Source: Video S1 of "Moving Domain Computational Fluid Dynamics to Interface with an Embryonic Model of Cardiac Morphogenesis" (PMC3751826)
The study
The authors film the beating heart of living zebrafish embryos, trace the moving inner wall frame by frame, and use that motion in two-dimensional flow simulations to study blood flow forces during heart development.

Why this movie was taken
It shows the hearts at the stages studied. Embryos carry Tg(fli1a:EGFP)y1, so endothelial cells, including the endocardium (inner heart lining), are green; only green is seen in the frames supplied. Embryos were treated with PTU from 10 hpf to block pigment, anaesthetised with tricaine and held in 1% low-melt agarose. Imaging was by inverted epifluorescence microscope with a 20x lens, at 20 frames per second; playback speed is not stated. The movie runs from a clip labelled 20-30hpf (scale bar 20 µm) to one labelled 110-120hpf (scale bar 40 µm), so apparent sizes cannot be compared directly. Embryos were imaged about every 20 hours; whether all clips show the same embryo is not stated.

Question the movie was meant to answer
What do the shape and wall motion of the heart look like at each stage, and do they differ between stages?

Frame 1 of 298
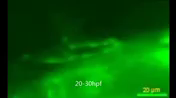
The embryonic zebrafish heart at this stage is a simple tube of two cell layers. An inner endocardium, marked here by fli1a:EGFP, lines the lumen, and an outer myocardium, unlabelled and so invisible, contracts around it. In other work, cardiac jelly, a hyaluronan-rich matrix, separates the two layers and transmits myocardial squeezing to the lining. The early tube has no valves. Whether its travelling contractions push blood by peristalsis or draw it along by suction is debated in zebrafish (PMC9409458). Later the tube loops, its atrium and ventricle balloon, and valves form at the constrictions. Flow exerts shear and pressure on endocardial cells, which can influence that remodelling; the wall motion filmed here supplies the moving boundary for calculating those forces.

In this 20-30 hpf clip, the heart is still a slender tube. Two nearly parallel, beaded rows of EGFP-positive cells border a narrow dark lumen, with no distinct chambers or valve leaflets. The beads are probably the thicker, nucleus-containing parts of flattened endocardial cells. The rows converge at one end, which could be a narrowing tube or one curving out of focus; at the other they flare apart. The broad glow alongside is probably out-of-focus vessels plus yolk autofluorescence. One frame cannot reveal the contraction phase, flow direction or which pole is which.

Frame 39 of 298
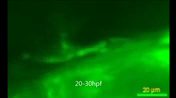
The tube beats as a wave that always runs the same way. Three times in full, and now a fourth, the flared end away from the broad yolk-side glow draws in first, the middle collapses one frame later, and the end nearest the glow then condenses into a bright knot before the tube reopens. Closure crosses about 35 µm of tube in some three frame steps and recurs every ten frames, with the lumen open for about half of each beat. In this frame the middle is shut, its two rows of EGFP-positive cells merged in one brighter band, while the glow-side end bulges just ahead of the closure. The brightening is probably wall overlap and cell crowding, not more EGFP.

Both walls move. In the stretch next to the flare the wall farther from the yolk travels about 5 µm and the nearer one about 2 µm, but closer to the glow they meet roughly midway, and at the flare itself the yolk-side wall lifts by 3 to 4 µm. Unlabelled myocardium presumably shortens and pushes the lining inward through the cardiac jelly. The fixed order suggests that the flared end is the venous, pacemaking pole and the glow-side end the arterial one, though no blood is labelled to prove flow direction.

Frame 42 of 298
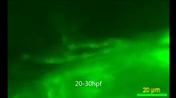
The tube finishes its fourth beat and relaxes. The collapsed middle reopens as the end nearest the glow draws in and condenses into a bright knot of EGFP-positive endocardium; that knot disperses within a frame or two, and the walls return to their parallel resting position around an open lumen. This completes the same wave, from the flared end through the middle to the glow-side end, that each earlier beat showed, so unlabelled myocardium probably contracts in that sequence and the glow-side end is probably downstream, toward the arterial pole.

Moving the closure along a valveless tube could push blood ahead of it and limit backflow, while the reopening behind it could draw blood in; no blood is labelled here to tell these apart. The fast recoil probably reflects myocardial relaxation plus elastic rebound of the cardiac jelly, helped by refilling. The knot's rapid loss supports crowding and overlap, since EGFP levels cannot change that quickly.

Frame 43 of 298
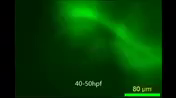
The movie now jumps about 20 hours of development to a 40-50 hpf heart, so the change is a new stage, not a continued beat. In other work, the tube by this age has looped and ballooned into an atrium and ventricle, with the atrioventricular canal as a constriction between them, but still lacks mature valve leaflets. Uneven cell-shape change and growth, influenced by blood flow, drive this.

Here the two parallel rows of endocardial cells are gone. The strongest signal is a curved band with broad ends and a narrow stretch. It could be part of the heart, but yolk and body-wall glow with out-of-focus EGFP-positive vessels would look much the same, and no cells or lumen can be made out in it. The dark space beneath, where a pericardial cavity would lie, holds a fainter haze that could be heart lining out of focus. The scale bar shows a much wider field, so the broader signal alone does not demonstrate growth. One frame cannot show which part is contracting.

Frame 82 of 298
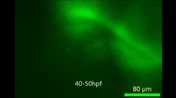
The heart is beating beside the bright band rather than forming it. The curved band of signal, including its two broad ends and narrow stretch, holds its place and outline throughout, which contracting chambers would not do; it is more likely yolk and body-wall glow, with nearby EGFP-positive vessels.

In the dark space beneath it, probably the pericardial cavity, a faint rounded structure alternates between a compact form closer to the band and a broader, lower one. The change recurs about every 12 to 13 frames, quick in one direction, over two or three frames, and slower in the other. This regular cycle suggests a chamber contracting and refilling, its weak signal coming from a thin endocardium largely out of focus. The fainter patch between it and the band changes in the same rhythm, so it could be the other chamber, but I cannot tell atrium from ventricle. The wall is too indistinct to show whether the lumen closes as it did in the tube.

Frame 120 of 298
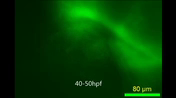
The heart keeps beating in place, and nothing suggests that its form changes within this clip. The faint rounded structure in the presumed pericardial cavity repeats its cycle three more times at the same pace, shifting between a broader, lower form and a more compact one nearer the bright band. A small, weak EGFP speck to its side is displaced and returns with each beat, as a bit of endocardial wall might be. Its return to nearly the same place supports cyclic wall motion over drift of the embryo, as does the bright band holding still.

The hazy patch just under the band brightens and spreads each time the rounded structure compacts, and fades as it broadens. The repetition makes this coupling real. It would fit one chamber changing as its neighbour empties, but the patch could also simply be wall pulled into or out of view by the same contraction, so alternation remains a guess. The unlabelled myocardium presumably drives the motion. Neither a lumen edge nor a valve region is resolved, so degree of closure, flow direction and chamber identity stay open.

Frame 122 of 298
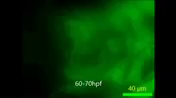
The movie now moves to a 60-70 hpf heart, so the change is a new stage rather than wall motion. In other work, the zebrafish heart by this age has a distinct atrium and ventricle. Endocardial cells lining the atrioventricular canal have begun forming a valve, and the ventricular wall is starting to trabeculate.

Here the fli1a:EGFP signal forms broad, patchy sheets around darker pockets, ending at a dark space that is probably pericardial cavity. One dim-centred region with brighter margins spans roughly 80 µm, a plausible size for a chamber, with endocardium around a lumen. A small bright patch nearby could be clustered endocardial cells, perhaps near the canal, but vessels or overlapping walls could look the same. Streaks farther from the cavity may be vessels of the body wall.

Detail is soft just after the cut, and one frame shows no beating, so contraction must test which parts are heart.

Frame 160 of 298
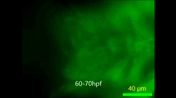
The heart now shows itself by moving: two neighbouring regions change in opposite directions, about six times over, while the streaks toward the body wall stay still, supporting their reading as vessels outside the heart. In each beat, every five to six frames, the region next to the pericardial space appears as a broad patch of EGFP signal, draws in to a narrow bright streak, then fades and spreads. As it condenses, the pocket beside it has a dim centre with brighter margins; within a frame or two that pocket turns into a smaller, evenly bright patch and stays so until the next beat. So the single 80 µm chamber I proposed may instead span parts of two chambers.

One chamber emptying into its neighbour, as an atrium and ventricle do, would explain this: crowded endocardium marks the region that has contracted, and a dim, margin-outlined pocket marks the one that is full. The pericardial-side region condenses first, so it may be the atrium, though so few frames per beat make the order a guess. The small bright patch softens just after each condensation but stays put, so it could be a more anchored part of the heart. No valve leaflets are resolved.

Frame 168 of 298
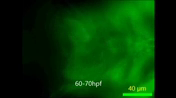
The heart runs through one more full beat and starts another contraction, so the opposed changes in the two regions keep recurring, which argues against a one-off tilt or focus drift. The region next to the pericardial space condenses to a narrow streak of EGFP-positive endocardium, fades and spreads over three or four frames, then fills out with its edge bulging toward the cavity, and condenses once more in nearly the same place. The neighbouring region holds a compact, even signal while the first is faded, then shows a dim centre with brighter margins at the second contraction.

This fits two chambers filling and emptying out of phase, with unlabelled myocardium folding the lining inward on each squeeze: the neighbour looks widest, its lining thinned around a lumen, just as the first chamber empties. Which is atrium is still a guess, though the first to squeeze would be. The small bright patch softens with each condensation and sharpens afterward, so it is probably an anchored part of the heart, perhaps near the canal or the outflow, although a vessel tugged by the beat could do the same.

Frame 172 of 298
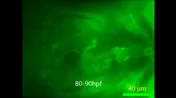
The 60-70 hpf heart first finishes the contraction under way: the narrow streak of endocardium beside the pericardial space fades within a frame or two while the neighbouring region loses its dim centre and becomes a compact, speckled patch. This repeats the opposed pattern expected of two chambers, with the neighbour probably squeezing after the first has emptied.

The movie then moves to 80-90 hpf. In other work, the ventricle by now has trabeculae, muscle ridges that the endocardium wraps (PMC9203006), and the atrioventricular valve is taking shape. Here EGFP-positive cells outline a rounded, speckled structure about 40 µm across, with a short bright arm and a compact bright cluster beside it. The speckling could be endocardium folded around early trabeculae, or simply a contracted chamber lining. The cluster could be endocardial cells crowded at the canal or outflow tract, or a vessel in cross-section. A thin line arches over a dark pocket on the other side, perhaps part of another chamber's wall or of the pericardial cavity. The sharper detail may reflect better focus rather than maturation, and beating must show which parts are heart.

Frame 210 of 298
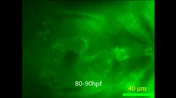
The 80-90 hpf heart beats as two joined chambers that work in sequence. In each beat, about every ten frames, the neighbour's thin endocardial wall swells into a high dome while the speckled chamber is still compact and begins to relax. The dome then collapses in a frame or two, and in that same step the speckled chamber broadens and its EGFP signal thins out. Over the next four or five frames that chamber squeezes back to its compact, bright form while the dome rises again. One chamber therefore empties as the other fills, and the filled one contracts next.

The short arm is a stretch of wall joining the two chambers rather than a separate structure: it lengthens and thins when the dome is full, then bunches and thickens after it subsides. It probably borders the atrioventricular canal, but no leaflets are resolved.

The order fits the smooth, large-swinging dome being the atrium and the speckled chamber the ventricle. Speckles persist when that chamber broadens, which modestly favours endocardium around trabeculae over contraction folds alone. The neighbouring cluster stays anchored and would then be the outflow tract, though an inflow vessel remains possible.

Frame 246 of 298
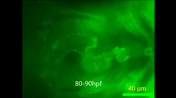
The 80-90 hpf heart keeps alternating between its two chambers for more than three further beats, with no sign of lasting change in form. Each time the presumed atrium collapses to a small arch beside the joining arm, the speckled chamber, probably the ventricle, is broad and its EGFP signal dilute; the ventricle then compacts and brightens again, as expected if unlabelled myocardium squeezes its endocardium together. By the end it is compact once more.

The junction itself moves: the arm is drawn nearly 10 µm toward the atrium when the atrium is small, and is pulled back into a bright hook as the ventricle compacts. Contracting muscle in each chamber probably tugs the canal between them. The dark pocket narrows as the ventricle broadens and reopens as it compacts, so it is probably fluid-filled pericardial space being displaced rather than a chamber lumen.

The ventricular edge runs up to the anchored cluster, modestly supporting outflow tract. The fixed order, atrium then ventricle, fits forward flow toward that cluster, but no blood is labelled and valve closure is not resolved.

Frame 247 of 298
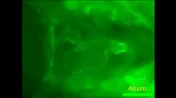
The movie cuts to a new, unlabelled clip, presumably the final 110-120 hpf stage, so the change reflects development, and perhaps another embryo, rather than a heartbeat. In other work, the heart by now has a trabeculated ventricle, maturing atrioventricular leaflets and an elastic bulbus arteriosus that smooths pulses into the outflow vessels.

Here thin EGFP-positive lines outline a broad, dim chamber about 60 µm long, probably a relaxed ventricle with its endocardium stretched thin. It looks larger than the speckled chamber did at the same scale, but filling phase or focal plane could explain that as well as growth. At one end sits a bright structure with two roughly parallel walls, which suggests a short tube and supports an outflow tract or bulbus. Short oblique strands at the opposite end may border the canal, and a straight line beyond them could be atrial wall or pericardial boundary. The faint interior does not show absence of trabeculae. Beating must test these identities.

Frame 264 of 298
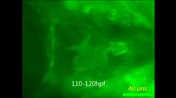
The 110-120 hpf ventricle (the stage label now appears) is beating. Four times, every five frames, it goes from a broad, dim form to a compact one with brighter, scalloped margins, supporting my reading of the opening view as a relaxed chamber. The far end and roof move most, drawing toward the anchored outflow end and shortening the chamber from about 55 to 40 µm, while dark space, probably pericardial fluid, opens behind it. Unlabelled myocardium presumably gathers the endocardium, perhaps around trabeculae, although contraction folds could look the same.

The oblique strands swing with each squeeze into two arms pulled from the ventricular corner, as tissue tethering the atrioventricular canal might; no leaflets are resolved. The paired-wall tube stays anchored but widens as each fully sampled squeeze begins and is narrow again when the ventricle is most compact, as now, when a neck of signal joins it to the ventricle. This fits an elastic bulbus that takes up the early part of ejection and then recoils. The straight line barely moves, so it is probably pericardial boundary rather than atrial wall.

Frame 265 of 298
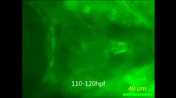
The ventricle relaxes from its squeeze in a single frame step, about 50 ms if the movie keeps every acquired frame. Its compact, scalloped outline dissolves into a broad, faint one, and its far wall moves back into the dark pericardial space that had opened behind it. The endocardium is probably being pulled thin again as unlabelled myocardium lets go and blood re-enters, so EGFP-positive cells spread and margins dim; blur of a fast-moving wall could add to the fading.

The two arms at the ventricular corner lose their taut shape, leaving a small patch and a short strand. Their slackening with relaxation supports contraction as what pulls them tight, as expected of tissue around the canal, though they may also have left focus.

The wall nearest the outflow moves least and persists as a short hook, while the neck to the paired-wall tube fades. The tube itself does not change width clearly in this step; it was already narrow at the end of the squeeze, so if it is an elastic bulbus most of its recoil came before the ventricle relaxed. No blood or valve is visible.

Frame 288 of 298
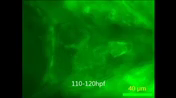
The 110-120 hpf ventricle keeps cycling between filling and squeezing, with no lasting change in form. It completes four more beats and is well into a fifth, each five frames long: one frame of relaxation, one at full width with a smooth roof, then two or three of squeezing to a compact outline with scalloped endocardial margins.

The paired-wall tube widens and narrows once per beat, strengthening the elastic bulbus reading. It swells by about a quarter, from roughly 16 to 20 µm, as the ventricle starts to shrink, is already narrowing while the ventricle is compact, and is near its narrowest at the end of the squeeze, when the neck is clearest. An elastic vessel distended by early ejection would behave this way, although the ventricle tugging or tilting the tube could contribute.

The two arms are already extended, though thin, as the ventricle begins to shrink, so ventricular compaction alone does not explain their tautness. One step earlier, when the ventricle is fullest, a faint rounded outline brightens beside them; a small, contracted atrium would look like this, and its refilling may help draw the arms out. No leaflets are resolved.

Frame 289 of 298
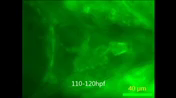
The ventricle stays contracted through this step while the outflow tube narrows, which helps order the two movements. The chamber's endocardium keeps a compact outline, and its beaded lower margin becomes more distinct. Meanwhile the paired-wall tube, already a little past its widest, loses about 3 µm of its width. If it is the bulbus, its elastic wall is probably recoiling late in ejection as inflow from the ventricle wanes, before the ventricle has clearly relaxed; a tilt of the tube could look similar.

The neck sharpens into a thin strand between ventricle and tube, perhaps outflow wall drawn taut between the contracted chamber and its anchor. No valve leaflets can be identified there.

At the opposite corner, the upper arm straightens and its base thickens while the side arm blurs, so canal tissue is still moving although the ventricle's size barely changes. This fits atrial motion contributing: the area beside the arms is now at its darkest, as a refilled atrium with a thinly stretched lining would be. The scalloped chamber with a neck repeats the view five beats, or 25 frames, earlier.

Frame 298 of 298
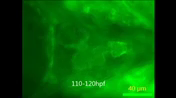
The ventricle runs through nearly two complete beats, enough to order its movements. It relaxes and fills to a broad, dim form with its roof stretched smooth, then squeezes into a compact outline, reopens and squeezes again. Matching phases recur five frames apart.

The paired-wall tube widens to about 21 µm just as the ventricle begins to shrink, and is narrower by late contraction and early relaxation. Early ejection probably distends an elastic bulbus, which then recoils; the same order has held in the beats before.

At the opposite corner, the arms shift away from the ventricle when it is fullest, then return as it squeezes. The faint rounded outline appears beside them again around full filling, and the upper arm curves along it; this may be a small, contracted atrium topping up the ventricle. It appears one step before the tube widens, so the beat probably passes from atrium to ventricle to outflow within two or three frames. No valve leaflets are resolved, so backflow remains unknown.

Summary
Unlabelled myocardium drives the embryonic zebrafish heart, and the fli1a:EGFP endocardium reports the resulting movement of its lining. At 20-30 hpf (frames 1-42) a slender, valveless tube closes as a travelling wave: in all four beats the flared end shuts first, then the middle, then the end nearest the glow. At 40-50 hpf (43-121) only a faint structure in the presumed pericardial cavity pulsates, regularly but without a readable form. By 60-70 hpf (122-171) two neighbouring regions change in opposite directions, as alternately filling chambers would. At 80-90 hpf (172-246) a domed presumed atrium collapses, a speckled presumed ventricle broadens in the same step and then compacts, and the junction between them swings nearly 10 µm. At 110-120 hpf (247-298) the presumed ventricle shortens from about 55 to 40 µm toward an anchored outflow tube. That tube, probably the bulbus arteriosus, widens as each ejection begins and narrows before the ventricle relaxes. Changes between clips reflect stage, and possibly different embryos; changes within clips are beating.

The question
The movie answers partly. Shape and wall motion do differ between the stages that can be read. The 20-30 hpf heart is a narrow tube whose walls meet in sequence (frames 7-12, 17-22, 27-32, 37-42). Opposed motion of two regions appears at 60-70 hpf (128-171) and is resolved at 80-90 hpf as atrium first, ventricle next (for example 226-236). At 110-120 hpf a compacting ventricle works with a distending outflow tube (252-298). The 40-50 hpf clip shows pulsation but not shape (44-120), so looping and chamber formation are missed. Beat rates cannot be compared: one beat takes about 10, 12.5, 5.6, 10 and 5 frames in the five clips, whereas heart rate in other embryos rises steadily to 72 hpf and then levels off (PMC13262856), so the clips were probably not all sampled or played at one rate. Chamber growth and wall speed remain unmeasured for the same reason, and because views, focus and possibly embryos differ. Blood flow, forces and valve leaflets are not visible.

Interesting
1. The outflow tube widens by about a quarter, from roughly 16 to 20-21 µm, at the start of ventricular shortening in all ten fully sampled beats, then narrows (252-298). An elastic bulbus may already be damping pressure pulses at 110-120 hpf; in other work elastin b is expressed there from 3 days (PMC4735684). Confidence is moderate, since tilt or tugging by the ventricle could mimic it. Faster imaging with labelled red cells would test this; elastin b loss would too, but it also changes bulbus cell fate, so late or partial loss would be needed.

2. The atrioventricular junction is pulled toward the atrium when the atrium is small and back as the ventricle compacts (172-246). Valve-forming endocardium may therefore experience cyclic stretch as well as shear. Motion is fairly certain; its role is a guess. Light-sheet strain mapping, then comparing klf2a reporter expression and valve form after stopping contraction or lowering blood viscosity, could help separate these inputs.

3. At 20-30 hpf the two walls share the closing movement unequally, and the balance changes along the tube: the wall farther from the yolk moves most beside the flared end, but the walls meet about midway nearer the glow (frames 8-10 and each later beat). Uneven tethering, myocardium or cardiac jelly could make shear asymmetric in a position-dependent way. Confidence is low from one optical plane. Three-dimensional imaging with a myocardial marker and a hyaluronan sensor would distinguish these causes.

